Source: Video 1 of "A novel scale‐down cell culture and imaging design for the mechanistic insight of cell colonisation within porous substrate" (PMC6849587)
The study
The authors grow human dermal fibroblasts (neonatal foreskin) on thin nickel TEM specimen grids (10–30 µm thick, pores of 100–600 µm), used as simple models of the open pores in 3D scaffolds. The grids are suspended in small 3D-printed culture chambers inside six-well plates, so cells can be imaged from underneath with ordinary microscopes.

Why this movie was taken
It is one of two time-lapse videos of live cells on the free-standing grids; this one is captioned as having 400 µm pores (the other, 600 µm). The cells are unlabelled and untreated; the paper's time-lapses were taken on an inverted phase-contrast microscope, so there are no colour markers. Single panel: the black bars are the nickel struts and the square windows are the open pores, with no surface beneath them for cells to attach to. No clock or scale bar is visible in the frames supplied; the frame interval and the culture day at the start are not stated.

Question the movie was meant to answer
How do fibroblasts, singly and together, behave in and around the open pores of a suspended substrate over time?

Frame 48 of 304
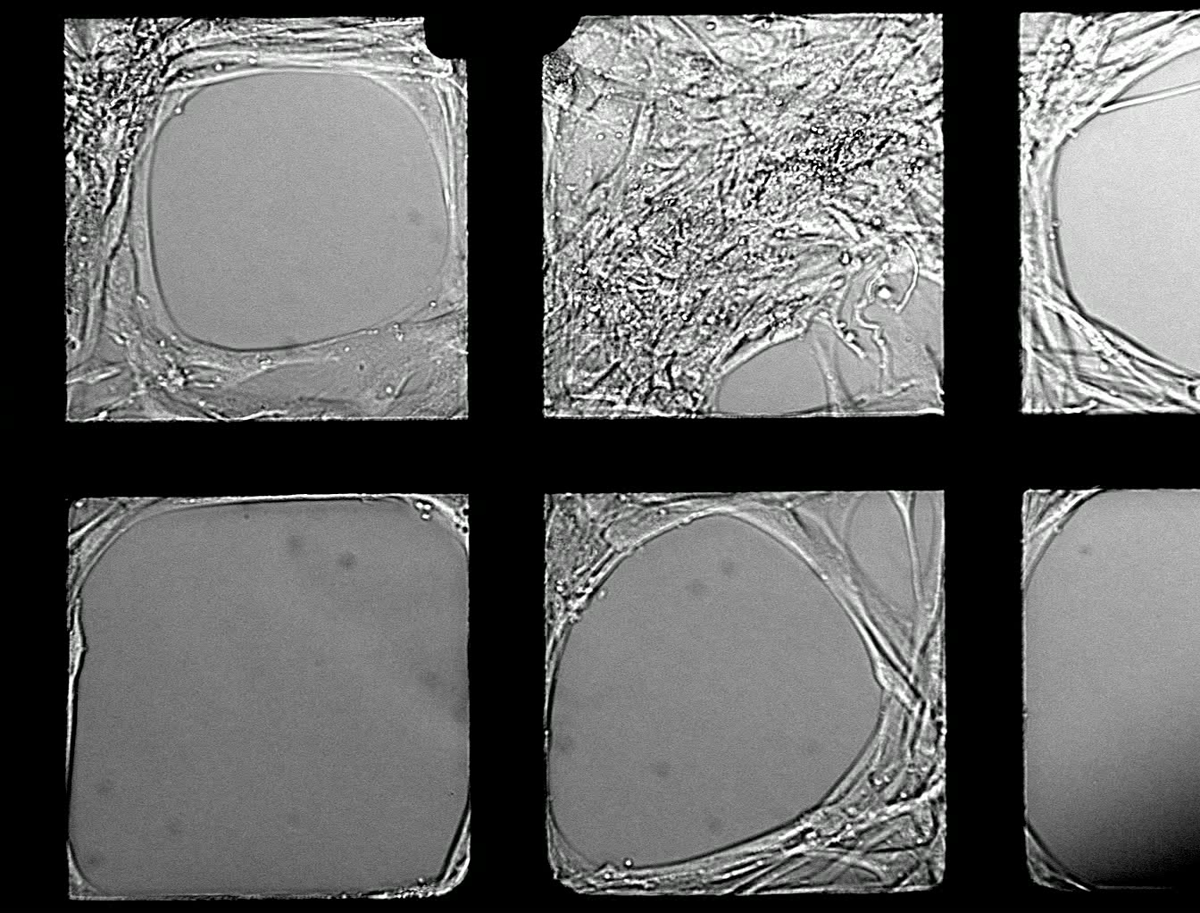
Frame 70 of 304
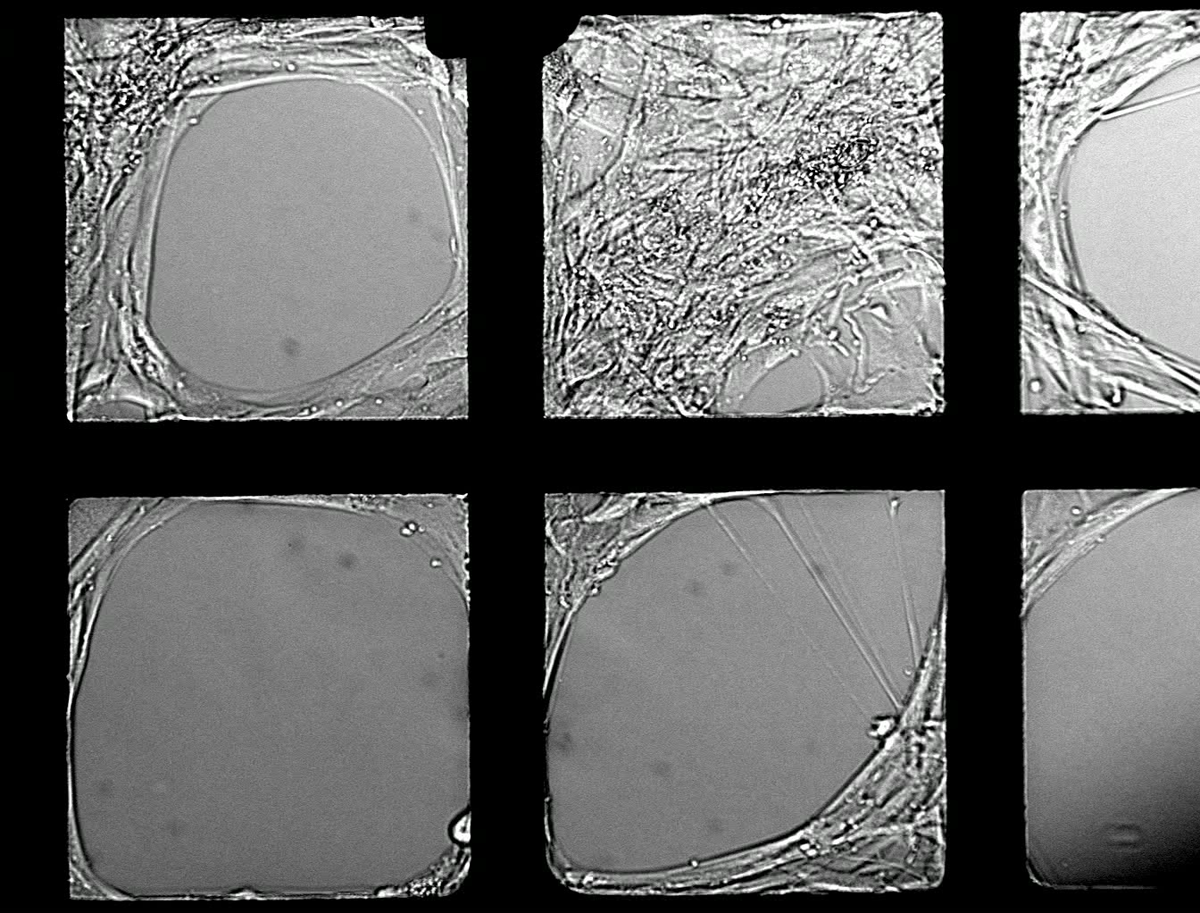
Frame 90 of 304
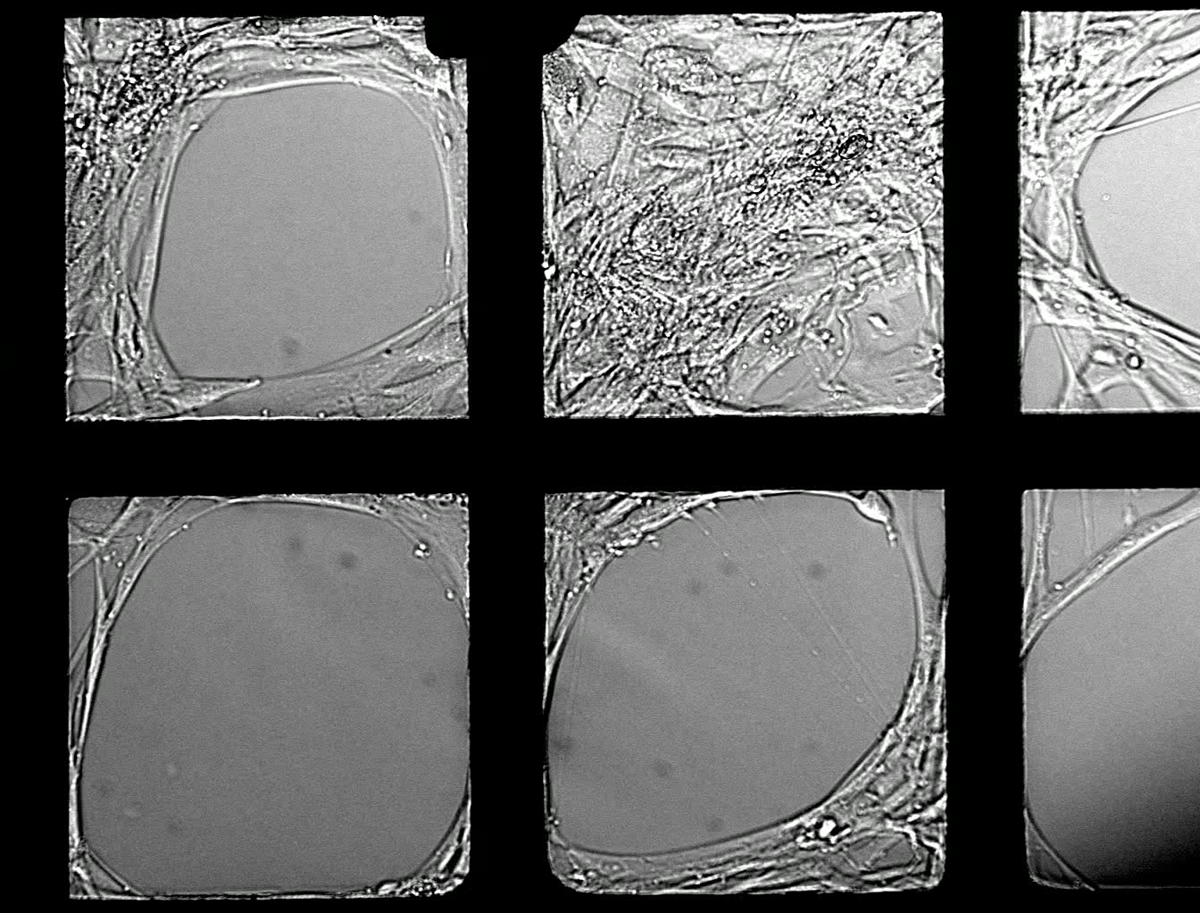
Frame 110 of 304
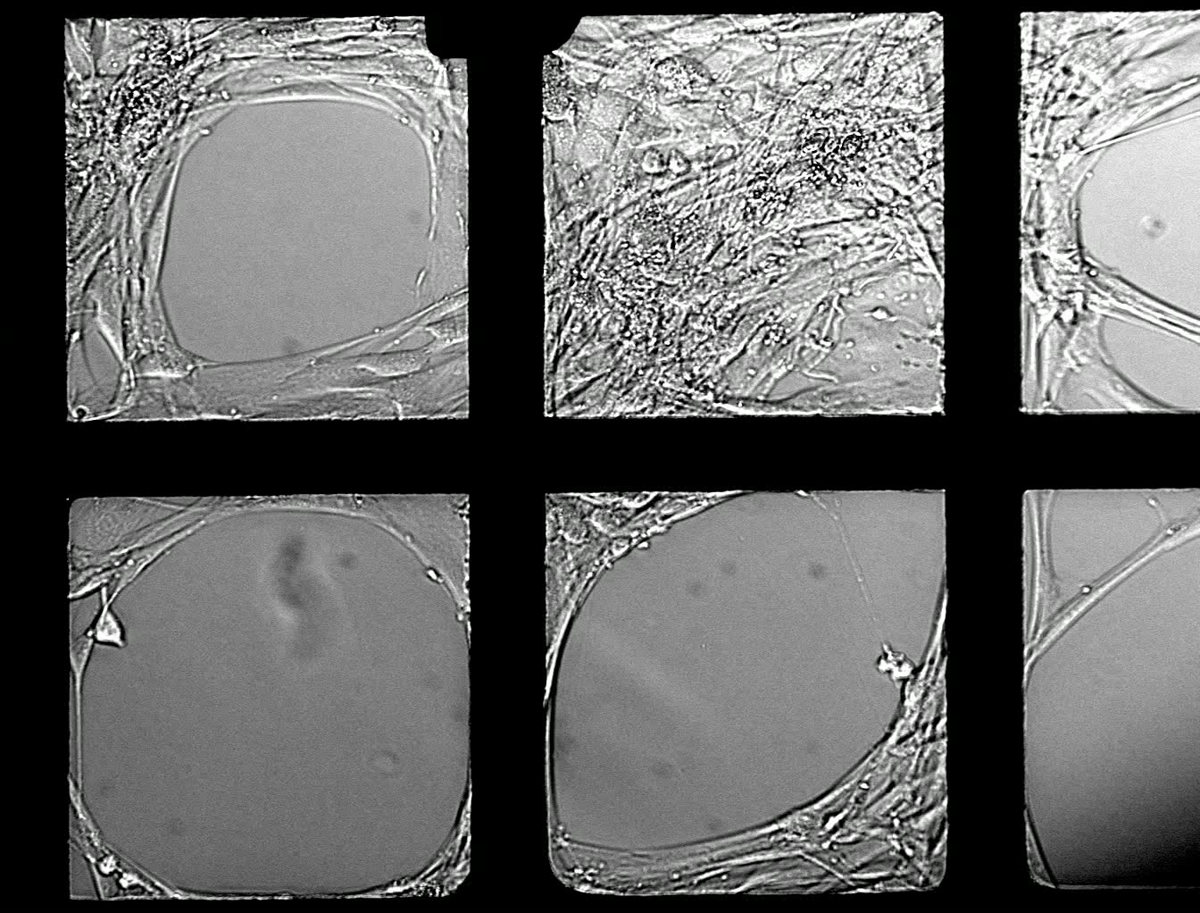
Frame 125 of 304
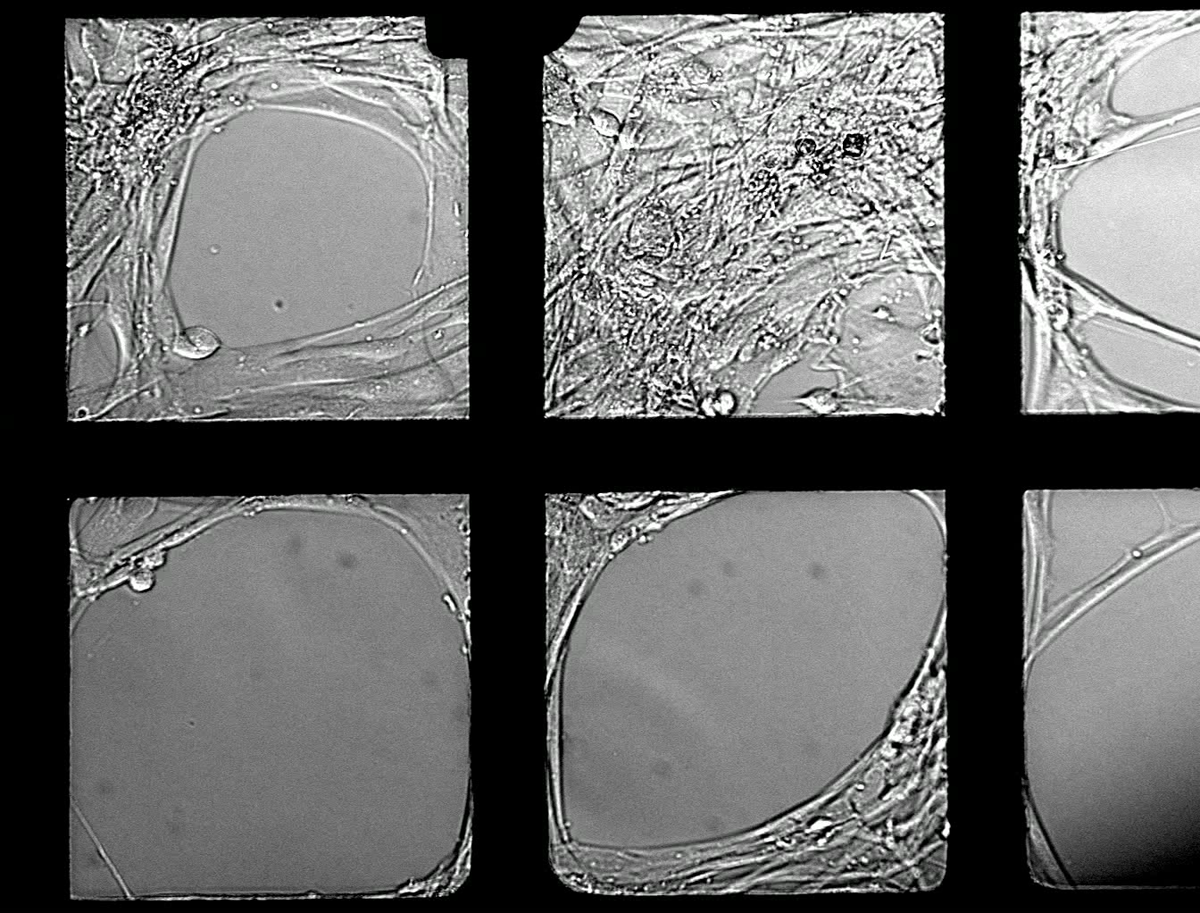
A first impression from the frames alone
A straight thread appears to exist before a multicellular cord, carry it, and outlast it. Seen: a thin, straight bright line already leaves the upper lining at about frame 35 and stays in similar orientation. Tissue gathers beside it as a cord by about frames 104-130, the cord recoils at about 138-139, and a straight thread remains until about 184-191. The notes treated the thread as a remnant, but a similar line is visible well before the cord. Inference: a matrix fibre or long cell process may act as a reusable track that cells climb onto and abandon. Continuity of one thread through the crowded frames is not proven.

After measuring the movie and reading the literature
One thread outlasts a neighbouring cell cord
In the one case visible, a taut thread that peeled off the tissue rim stayed straight across open space while a thicker cord of cells drifted down to it and snapped, and the thread itself broke about 50 frames later; no cell was seen using the visible half of the thread as a track, and what the thread is made of was not tested.

What could not be tested comes first. This is one thread and one cord in one pore, with the right half off-screen, no label, no frame interval and no other movie. Nothing here tests what the thread is made of or whether it bears load.

The first reader asked whether a line seen before a cord, and after its recoil, was one thread used as a track. The sequence holds; the track does not.

A column kymograph shows an essentially unbroken line from about frame 16 to about 180. Its contrast beats every parallel control line in 169 of 169 frames, 18-186, although tracking is poor after 179 and the end was followed by eye. It begins earlier than reported: at frames 11-22 a gap opens in the upper lining and its free edge peels away as a taut line.

The doubtful moment is the cord's rupture. The cord overlies the thread at frame 134 and has snapped by 135. Against one identity, contrast drops sharply, the line ends a few pixels higher, and extra faint or beaded lines appear. For it, the angle is unchanged and the line's path through the wall tissue is occupied before and after, while the cord's foot recoils separately as a bulb. I put the same thread at about 88%.

The cord was not built on the visible thread. It is the next margin of the lining, freed when a hole opens above it at frames 114-126. The gap to the thread closes overall, but not steadily: it widens again near frame 80. The cord reaches the free span only at about 128-134. The thread does not bend measurably, which is weak evidence because a taut line could carry axial load. Thread and cord share tissue at the left anchor, so support there remains open. No cell was seen moving along the visible span.

The thread breaks at 186-187, and a rounded stub curls and shortens to the wall over about ten frames. This favours a stretched cell process over a matrix fibre, by inference only.

The source paper describes cells that slide from corners, thin, rupture and reattach, and cells that serve as struts for others. The nearest earlier paper opened describes ripping fibroblasts and cables that slide and join. Membranous fibroblast tracks guide other cells on glass. Other threads in this movie were viewed in sampled frames; none was clearly re-covered, though one set of faint lines may have merged with a cord.

What remains is one well-tracked example of two successive margins in which the thinner outlived the thicker.

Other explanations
1. Extracellular-matrix fibre exposed as the margin peeled away. For: straight, uniform, runs through wall tissue toward the strut, survives the cord. Against: thinning and a bulb-ended, curling retraction. Not excluded without a label. About 0.20.
2. Reusable track that cells climb and abandon. For: cord beside or on the thread for 1-7 frames; one recoiling stump lies on the line at frame 135; shared anchor tissue. Against: open gap for about 100 frames, separate origin of the cord, no cell seen moving along the visible span, 0 of 1 thread re-covered before contact, no measurable bend. A taut line could carry an axial load without bending, so straightness is weak evidence. About 0.05.
3. The late line is a new retraction fibre of the cord (the reader's refuter). For: contrast step, 5-7 px shift, extra lines at frames 134-135. Against: same angle, near-continuous position, same in-tissue path while the cord foot recoils separately as a bulb. About 0.12; this concerns identity and is independent of the other rivals.
4. Optical artefact or scratch. It moves, breaks and retracts. Below 0.01.

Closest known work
- Nearest: PMC3440599 (opened by passages). Fibroblasts in open pores hold the edge at both ends, slide, 'rip' and reattach, then form fibres or cables that slide across pores and join into thicker cables. Same: both structures and their meeting. Differs: PDMS pores; in the passages read no single thread is followed before and after a cord.
- PMC6849587 (source, opened): same cells, sliding, thinning, rupture, reattachment, cells as struts. Differs: this thread-cord pair is not described.
- PMC10431708 (opened by passages): membranous fibroblast tubules from retraction fibres on glass guide cancer cells. Same: the memory-track idea. Differs: substrate-anchored and shown to guide; here free in space and no guidance seen.
- PMC3764044 (searched by keyword; only the abstract opening was returned): pore filling and fibronectin, relevant to the matrix rival.
What is left as new: one frame-by-frame example in which a thin earlier margin survives contact with, and rupture of, a thicker later one. The literature search was short (five searches) and open-access only.

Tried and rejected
- Global best-line search jumped to the cord or lining in several frames (for example 110 and 154-170) and was not used for continuity; replaced by local tracking with a parallel-line null and kymographs. Local tracking assumes small steps, so it cannot by itself prove identity at 134-135.
- Automatic gap values are affected by fringes and texture (60 px at frame 30, None at some frames); only the trend is used, and it is not monotonic.
- Upper left pore as a second track: a cell body advances beside a line at frames 202-264, but the line looks like that cell's own arm; not resolved.
- One script failed on import and was rerun.
- Not run: counts of all threads in the movie, the last unopened stills, any test needing labels or cuts.

